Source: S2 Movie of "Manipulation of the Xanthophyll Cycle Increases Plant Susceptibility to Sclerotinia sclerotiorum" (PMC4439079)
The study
The authors inoculate Arabidopsis leaves with the necrotrophic fungus Sclerotinia sclerotiorum and use chlorophyll fluorescence imaging to study non-photochemical quenching (NPQ), the dissipation of excess absorbed light energy as heat, and its relation to plant defence.

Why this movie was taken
It is part of the description of NPQ kinetics in inoculated leaves, here under excess light (725 µmol photons m-2 s-1); a companion movie uses low light. One leaf is shown, presumably Col-0 with wild-type fungus (not stated for this movie). Part of it was inoculated with a mycelial agar plug; the rest is the un-inoculated control. Leaves were dark-adapted for 1 h before measurement with an Imaging-PAM fluorometer. Colour is not natural: it codes NPQ, from black (zero) to purple (one), probably displayed as NPQ/4. The printed clock runs from 0' to 6.50' (minutes; whether .50 is decimal or seconds is unclear). Actinic light is switched off at 4 min. No scale bar.

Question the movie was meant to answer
How does NPQ change over time during strong illumination and after the light goes off, and does it differ between inoculated and un-inoculated regions?

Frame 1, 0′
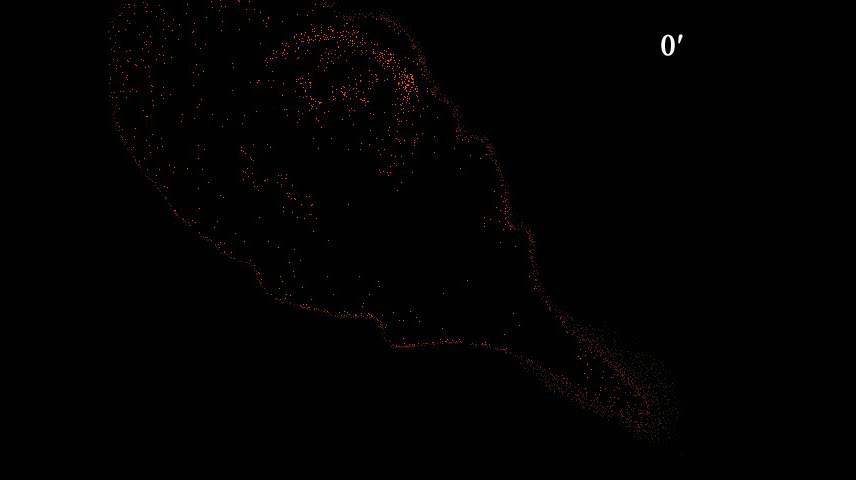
The leaf's mesophyll cells are dark-adapted and are not yet dissipating excess light as heat. In each chloroplast, photosystem II and its antenna chlorophylls pass absorbed energy to photochemistry, lose it as heat or re-emit it as fluorescence. In strong light, electron transport pumps protons into the thylakoid lumen faster than ATP synthase releases them. Work in Arabidopsis shows that the acidified lumen activates PsbS, giving quenching within seconds to a minute or so, and violaxanthin de-epoxidase, which makes zeaxanthin over minutes and strengthens it. In darkness the proton gradient collapses quickly, whereas zeaxanthin is re-epoxidized slowly. Sclerotinia secretes oxalic acid and kills host cells, so it could disturb several of these steps. Four minutes at 725 µmol photons m⁻² s⁻¹, then darkness, will test build-up and relaxation near and away from the fungus.

Nearly all of the blade reads zero, as it must when maximal fluorescence is being compared with its own dark reference. The faint speckle at the margin and petiole is probably ratio noise where chlorophyll signal is weak. Similar speckle forms an arc and patches in the blade, densest in one broad area, possibly marking plug-covered or damaged tissue; this frame cannot confirm the inoculation site.

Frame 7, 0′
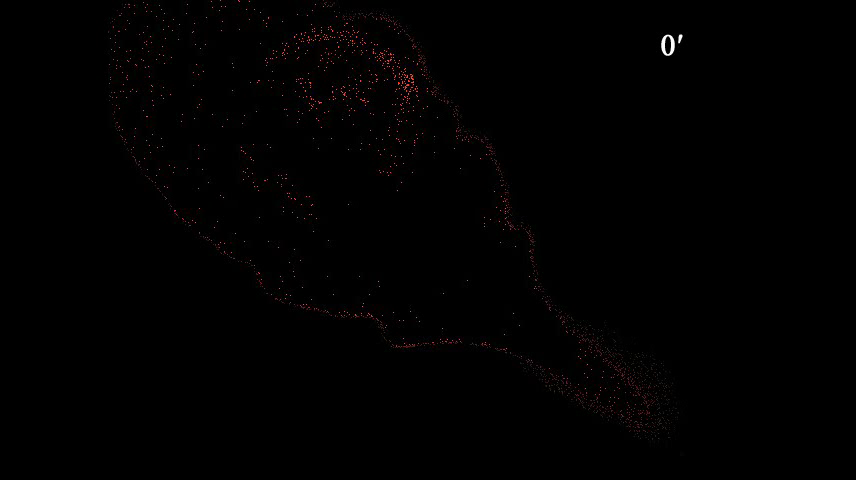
The leaf's chloroplasts are still at their dark-adapted baseline: NPQ has not risen anywhere in the blade, and the printed clock still reads 0′. The speckle at the margin, on the petiole and in the arc keeps the same pattern point for point. Independent measurements would scatter differently each time, so this is almost certainly a single reading held on screen. The stillness therefore says nothing about how quickly the thylakoid lumen acidifies or PsbS responds.

It also means the persistence of the arc and patches is not extra evidence that the tissue there differs. Weak chlorophyll signal, from plug-covered or damaged cells, remains a guess. Because each point is compared with its own dark maximum, a zero here would hide any difference in starting fluorescence between infected and healthy tissue; only the response to light can separate them.

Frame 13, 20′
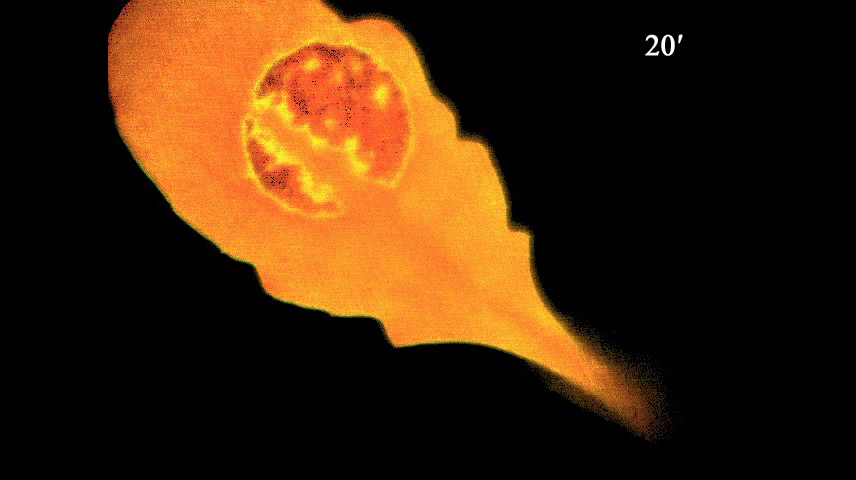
Across most of the blade, mesophyll chloroplasts have switched on heat dissipation, rising from zero to a modest, fairly even NPQ. The clock's 20′ is probably 20 s, since the series ends at 6.50′. If so, this is probably the fast phase, with lumen acidification acting through PsbS before much new zeaxanthin forms.

A roundish area, probably the inoculation site, responds differently. Much of it reads lower, with scattered zeros, while its thin rim, the edges of a strip crossing it and several isolated inner islands exceed the surrounding blade. The strip, probably the midrib, stays near the blade's level. The zero-time arc and patches broadly match the low tissue, strengthening the guess of weak or damaged chlorophyll signal.

Dying cells may be pumping fewer protons or leaking them; lower starting fluorescence or plug shading could also reduce NPQ. Stressed but living border cells may acidify their lumens faster, perhaps because carbon fixation uses less ATP. NPQ alone cannot distinguish these.

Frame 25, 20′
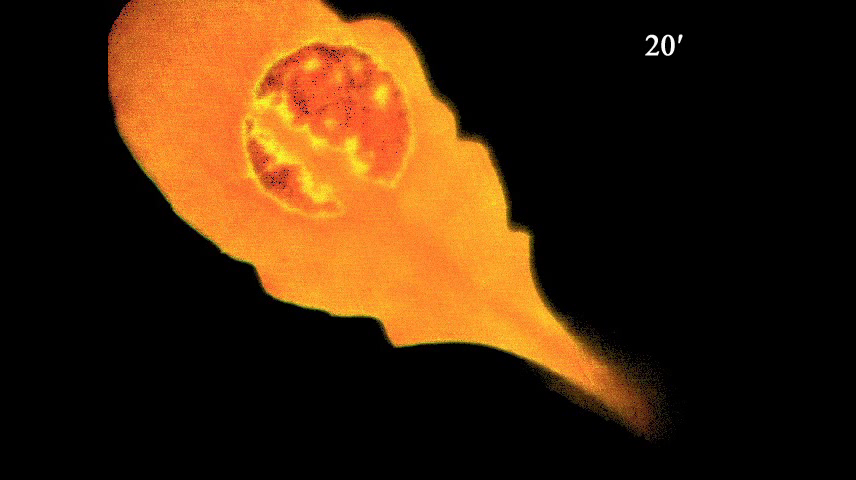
The leaf's mesophyll shows no further change in heat dissipation: the clock still reads 20′ and even the scattered zeros repeat, so this is the same reading held on screen. It does not mean that quenching has reached a plateau.

The layout of the response is still informative. The cells with raised NPQ form the rim of the probable inoculation site, line both sides of the midrib strip and make small islands within the low tissue, so most but not all of them lie where low-NPQ tissue meets tissue responding like the rest of the blade. Plug shading alone would lower NPQ but would not readily raise it along these borders, although light scattered at the plug's edge might. The pattern fits living, stressed cells beside more severely damaged ones, but that remains a guess.

One lit reading cannot separate slow induction in the low tissue from a lasting loss of quenching capacity.

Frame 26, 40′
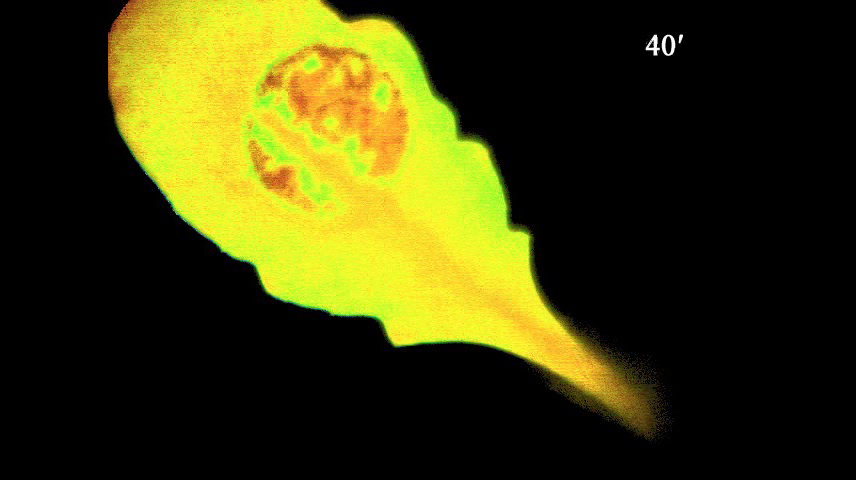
The leaf's mesophyll is still building heat dissipation: NPQ rises clearly again across the blade, so quenching had not plateaued at the last reading. If 40′ means 40 s, lumen acidification acting through PsbS probably still dominates. After 1 h of darkness, Calvin-cycle enzymes are not yet fully activated, so little ATP is used and protons accumulate; new zeaxanthin may be starting to add to the effect.

Within the probable inoculation site, the low tissue also rises and its scattered zeros vanish, so many chloroplasts there can still energize their thylakoids. Most of it has passed the blade's earlier level but stays well below the blade's present one, and the darkest patches have only just reached that earlier level, which fits either slow induction or a lower ceiling. The patches beside the midrib still lead, while the thin rim's advantage has shrunk.

The midrib now trails the blade, inside the site and toward the petiole, so its lower NPQ probably reflects anatomy, not infection.

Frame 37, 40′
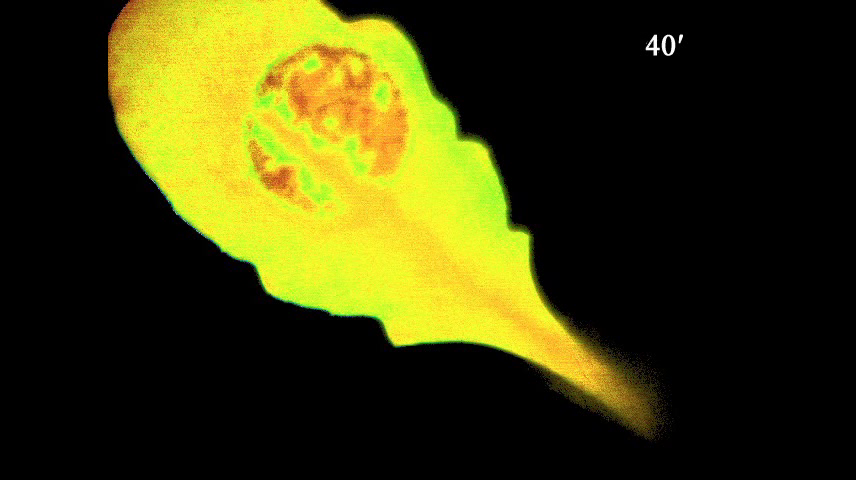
The leaf's mesophyll shows no further change in heat dissipation: the same 40′ reading is still on screen, so this stillness does not mean that lumen acidification or quenching has levelled off.

The small islands of high NPQ inside the low tissue keep the places they held at 20′, away from both the rim and the midrib, so they mark particular groups of cells rather than chance noise. A mosaic like this would fit uneven attack beneath the plug, with stressed but living cells among more damaged ones, though uneven plug contact could also contribute.

The rest of the blade is not uniform either. NPQ is somewhat higher along parts of the margin, including the side nearest the site, and lower toward the tip. Leaf anatomy, tissue age or uneven illumination could cause this, so modest differences near the site cannot be assigned to the fungus.

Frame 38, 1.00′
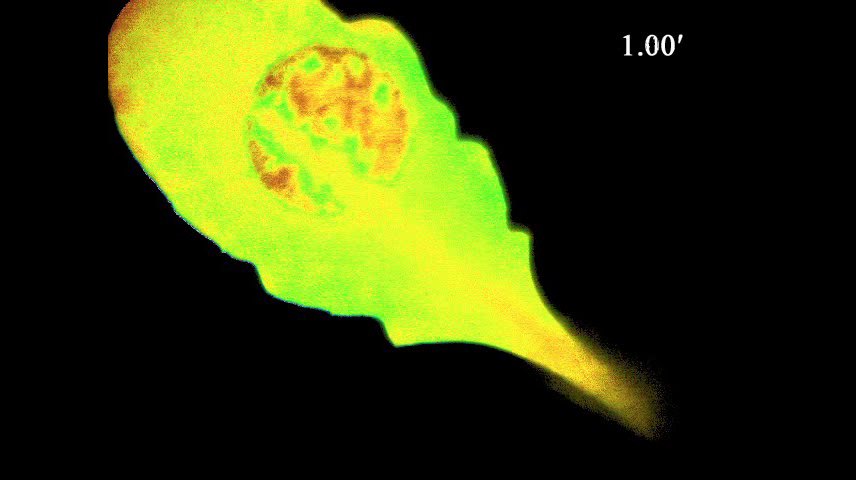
The leaf's mesophyll is still increasing heat dissipation, with another modest rise across most of the blade. The clock's step from 40′ to 1.00′ shows that it reads minutes and seconds, so 6.50′ is 6 min 50 s. At one minute, lumen acidification and PsbS probably still carry most of the quenching, while violaxanthin de-epoxidase may be starting to add zeaxanthin.

Within the probable inoculation site, cells are diverging. Much of the moderately low tissue has risen about as much as the blade, so it is still energizing its thylakoids without yet catching up, but the darkest patches have gained less and lag further behind. That favours a weaker proton gradient or lower quenching capacity there, without excluding very slow induction. The high-NPQ islands and midrib-flanking patches rose slightly less than the blade, so their lead has narrowed a little, a first hint that it may be speed rather than a higher ceiling.

The midrib rose no faster than its surroundings and still trails the blade, as does the tip, so low NPQ alone does not mark infection.

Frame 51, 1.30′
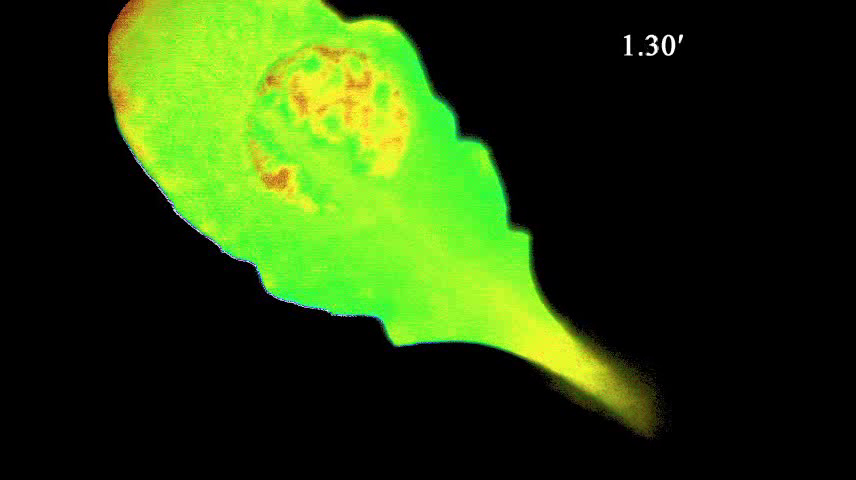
The leaf's mesophyll continues to build heat dissipation, with a clear NPQ rise across the blade, midrib and petiole over these 30 s. Lumen acidification acting through PsbS is probably still contributing, and newly made zeaxanthin may now be adding to it, although NPQ cannot separate the two.

Within the probable inoculation site, the moderately low tissue keeps rising and the darkest areas shrink to a network, an outer arc and a core beside the midrib. Many of these cells were therefore slow rather than unable to quench; the persistent remnants still fit a weak proton gradient or lost capacity. The high-NPQ islands gained less than the blade and have lost most of their lead, and the midrib-flanking patches now nearly blend into the blade. That strengthens the idea that they had a head start, not a higher ceiling.

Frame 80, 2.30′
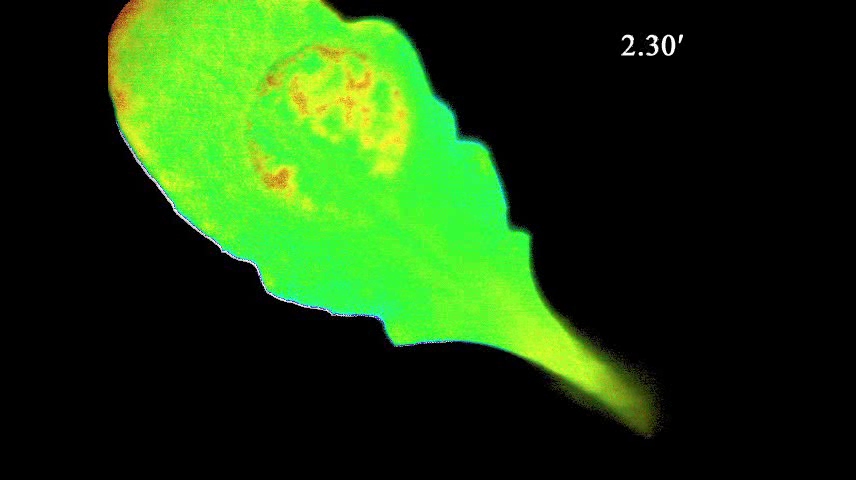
The leaf's mesophyll slows its build-up of heat dissipation: most of this interval's NPQ rise occurred by 2.00′, and the blade gained almost nothing over the next 30 s. The midrib inside the site now nearly matches its surroundings. Calvin-cycle activation probably now uses more ATP and lets protons leave the lumen, while accumulating zeaxanthin helps sustain quenching; NPQ cannot show this balance directly, and one flat step does not establish a plateau.

In the probable inoculation site, tissue flanking the midrib has joined the blade, and the high-NPQ islands no longer exceed it, further supporting a head start rather than a higher ceiling. The low network keeps shrinking, but an outer arc and the core beside the midrib persist. More than half of the tissue outside the midrib strip still reads below the adjoining blade, so slow induction, reduced quenching capacity or a weak proton gradient all remain possible there.

The extreme NPQ fringe along one margin probably reflects slight leaf movement.

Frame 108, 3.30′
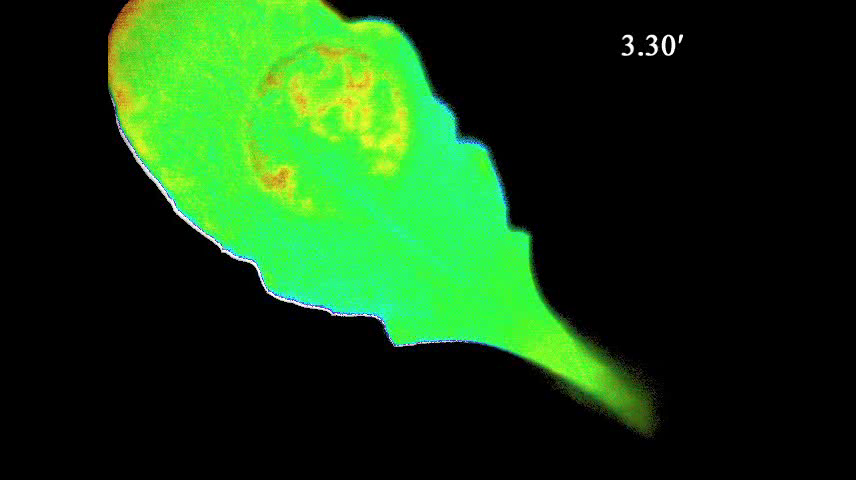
The leaf's mesophyll resumes adding heat dissipation and then slows: the blade's NPQ rises clearly between 2.30′ and 3.00′, most in the basal half, but only slightly in the next 30 s, when the petiole gains most and the tip still trails. The nearly flat step before this was therefore not a plateau; such stepwise progress may include variation between readings. The overall rise under steady light fits zeaxanthin accumulating and strengthening PsbS-dependent quenching, though slow changes in lumen pH could contribute. Any extra proton release from Calvin-cycle activation is evidently not enough to reverse it.

The midrib, which lagged early, now stands slightly above its surroundings from the inoculation site through the basal half. Its earlier low NPQ therefore reflected slower induction, not a lower ceiling, perhaps because its thicker tissue responds differently to light.

In the probable inoculation site, the low tissue also rises and its darkest area shrinks by more than half, but the remaining outer arc and core keep well below the blade. That the midrib has caught up while these patches have not favours a local loss of quenching capacity or a weak proton gradient, though slow induction and plug effects remain possible.

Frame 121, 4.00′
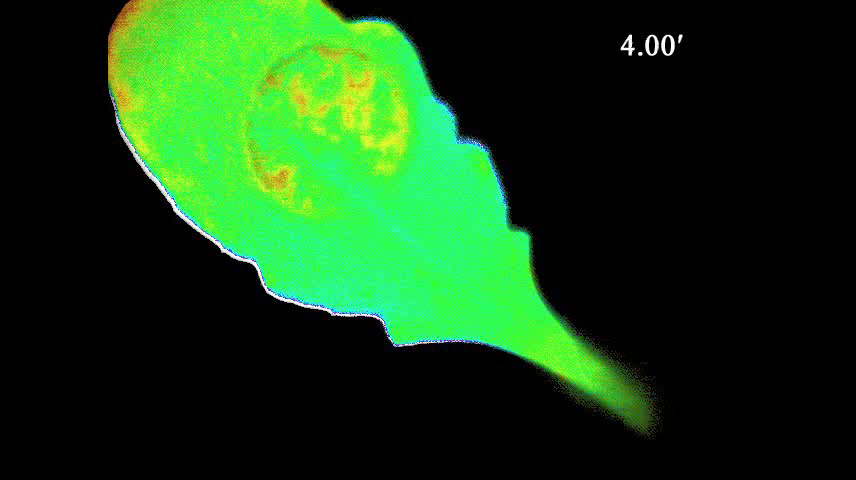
The leaf's mesophyll ends its light period with heat dissipation still inching upward. The blade's NPQ gain over this last 30 s step is very small, clearest in the basal half, where the midrib still stands slightly above its surroundings, so the slow, probably zeaxanthin-supported phase has nearly stopped for now. Actinic light goes off at 4 min, but NPQ has not fallen anywhere, so this is probably the last lit reading, with the proton gradient still in place.

In the probable inoculation site, cells outside the midrib strip gain at least as much as the blade, so many are still inducing slowly and four minutes was too short to show their ceiling. The lowest patches, in both core and outer arc, creep up only a little. More than half of the tissue outside the strip remains below the adjoining blade, and the rest has reached its level. The low remnants are candidates for a weak proton gradient or damaged quenching, though a strip at the extreme tip margin is also low, so low NPQ alone is not specific to infection.

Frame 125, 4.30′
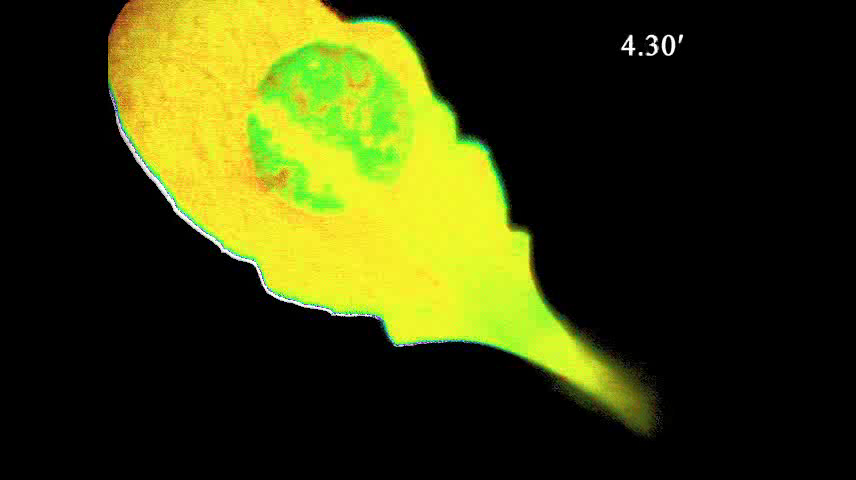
The leaf's healthy mesophyll is rapidly shutting down heat dissipation: by about 30 s after lights-off, NPQ has dropped sharply across the blade and midrib, though not to zero. This speed fits collapse of the proton gradient and PsbS deactivation; in other Arabidopsis leaves this fast component relaxes within 1–3 min (PMC5727089). The remainder could reflect zeaxanthin, some photoinhibition or incomplete relaxation.

Much of the probable inoculation site relaxes far less, so it now stands above the blade, reversing the lit contrast. These cells may be retaining zeaxanthin or lumen acidity. Photosystem II damage or fluorescence loss could also read as lasting NPQ, but only if it arose during the light, since earlier damage is already in the dark reference. Plug shading does not readily explain quenching held in darkness. The strip along the midrib relaxes like the blade, suggesting spared tissue.

The lowest patches, including part of the outer arc, hardly change, so little of their quenching was rapidly reversible. The islands and midrib-flanking cells that led early drop more than their neighbours. Many cells that induced slowly are therefore abnormal in relaxation too, whereas the low-NPQ tip relaxes, separating it from the site.

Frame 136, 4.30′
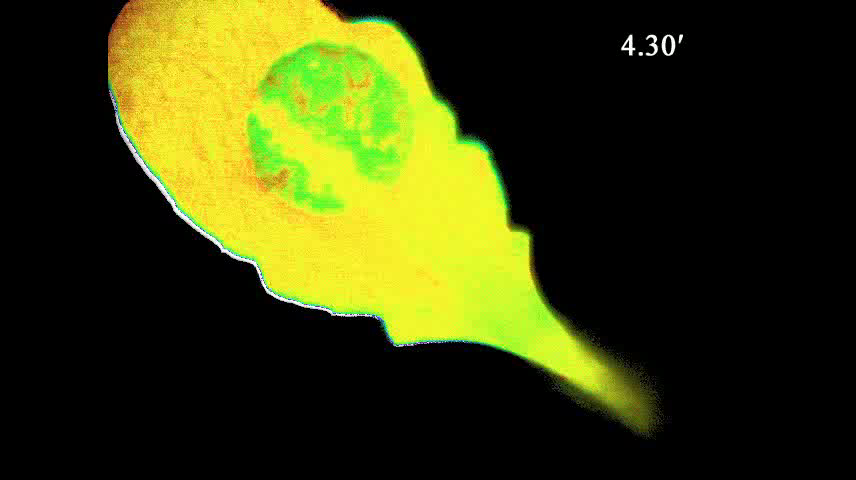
The leaf's mesophyll shows no further relaxation of heat dissipation: the 4.30′ reading is still on screen, so the remaining NPQ cannot yet be divided into slowly reversible and lasting parts.

The layout shows how local the disturbance is. Tissue with retained NPQ ends sharply at the roundish border of the probable inoculation site, and the blade just outside has mostly relaxed to the level of the wider blade. This fits cells altered by direct contact with the fungus or its secretions, more than a signal spread through the leaf, though an effect of the plug itself would be local too.

High residual NPQ is not unique to the site: the petiole and the blade base beside it also keep more than the rest of the blade. That tissue did not have higher NPQ in the light, so its remainder reflects slower relaxation rather than a larger starting value. Healthy tissue can therefore also relax slowly at first, and only later readings can show whether the site differs in kind.

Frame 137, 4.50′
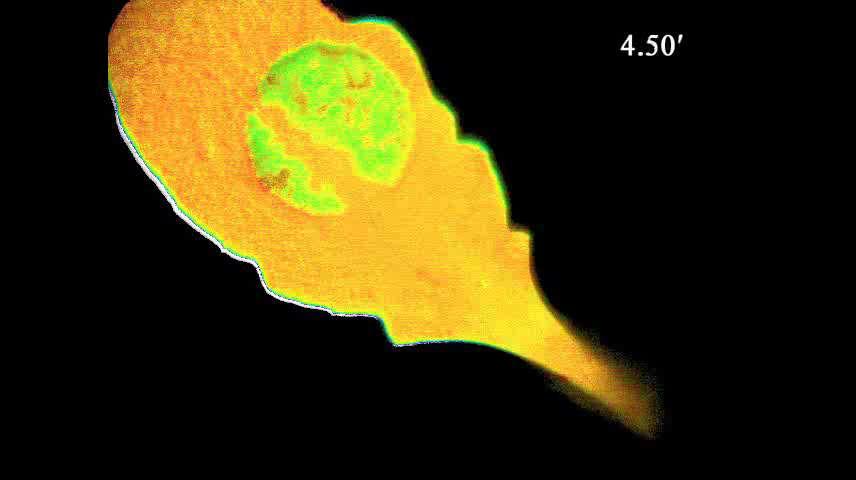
The leaf's healthy mesophyll is still relaxing heat dissipation: NPQ falls clearly again across the blade, midrib and most strongly the petiole, so much of the remainder at 4.30′ was still reversible. Zeaxanthin re-epoxidation normally takes many minutes, so this is probably the tail of proton-gradient collapse and PsbS deactivation, perhaps slowed by zeaxanthin.

In the probable inoculation site, NPQ also falls, but by a smaller fraction of what was there, so the site still stands clearly above the blade. Some quenching there is therefore reversible but slow, which weakens permanent photosystem II damage or lost fluorescence as the whole explanation. Persistent lumen acidity or zeaxanthin could slow it. The outer rim and the tissue flanking the midrib strip keep intermediate values, while the strip itself follows the blade. The low patches of the outer arc and core persist, though they differ less from their neighbours because those neighbours fell more.

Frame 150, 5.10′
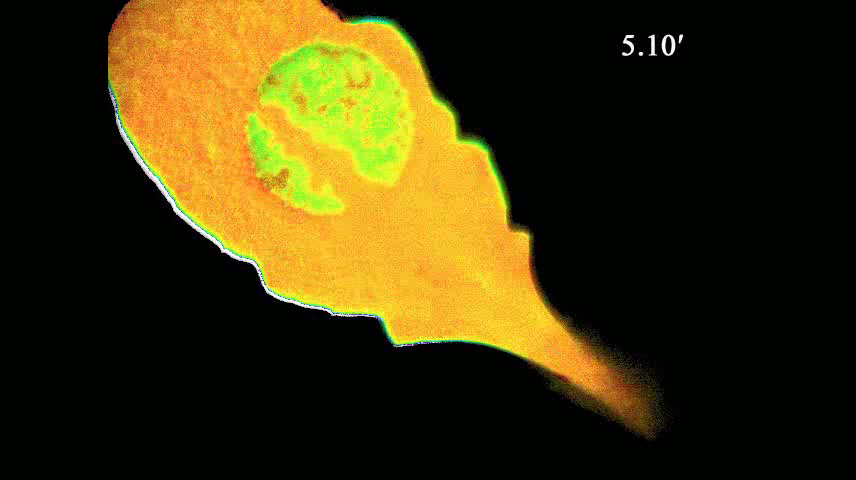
The leaf's healthy mesophyll is still relaxing heat dissipation, but more slowly: NPQ slips only slightly across most of the blade, with clearer drops at the base and petiole. The base is losing its small excess over the rest of the blade, so that excess was at least partly reversible, not lasting photodamage. The slowing fits a mostly collapsed proton gradient, with the remainder probably held by zeaxanthin, which NPQ cannot confirm.

In the probable inoculation site, most cells also lose a little NPQ yet stay well above the blade, and their boundary does not move. Slow relaxation without spread fits a fixed local defect. Small patches in the core and outer arc remain lower than their neighbours, so a mosaic of differently affected cells persists. The midrib strip still tracks the blade.

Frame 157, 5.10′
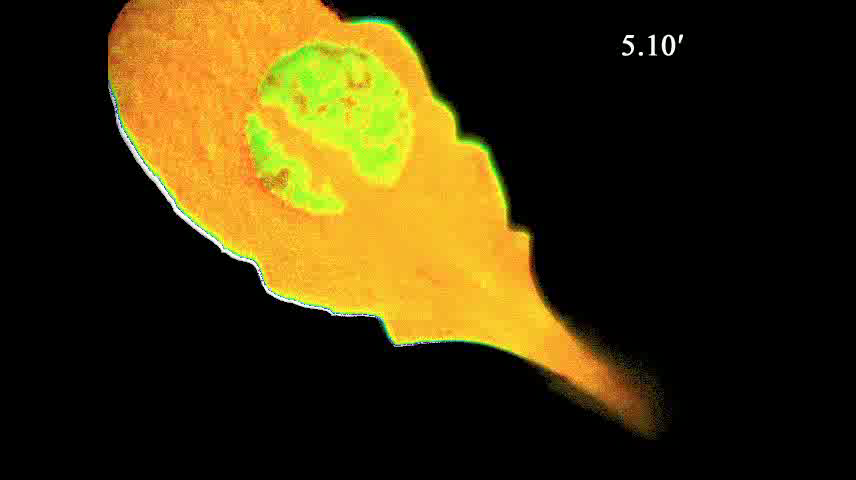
The leaf's mesophyll shows no further relaxation of heat dissipation: the 5.10′ reading is still on screen, so this stillness does not mean that the remaining quenching is permanent.

The layout adds a caution about the border of the probable inoculation site. A narrow band of tissue along one outer edge, facing the leaf margin that carries the extreme NPQ fringe, reads lower than the wider blade, as if those cells had relaxed more completely, but the opposite edge has no matching band. A fungal signal spreading outward would more readily give a ring. Slight leaf movement since the dark reference could produce a one-sided band, as it probably did the fringe, if the site's starting fluorescence differs, so reading the outer arc as damaged quenching is less secure at its thin edge. The broad retained quenching on both sides of the midrib is too extensive for that explanation and still fits locally altered cells.

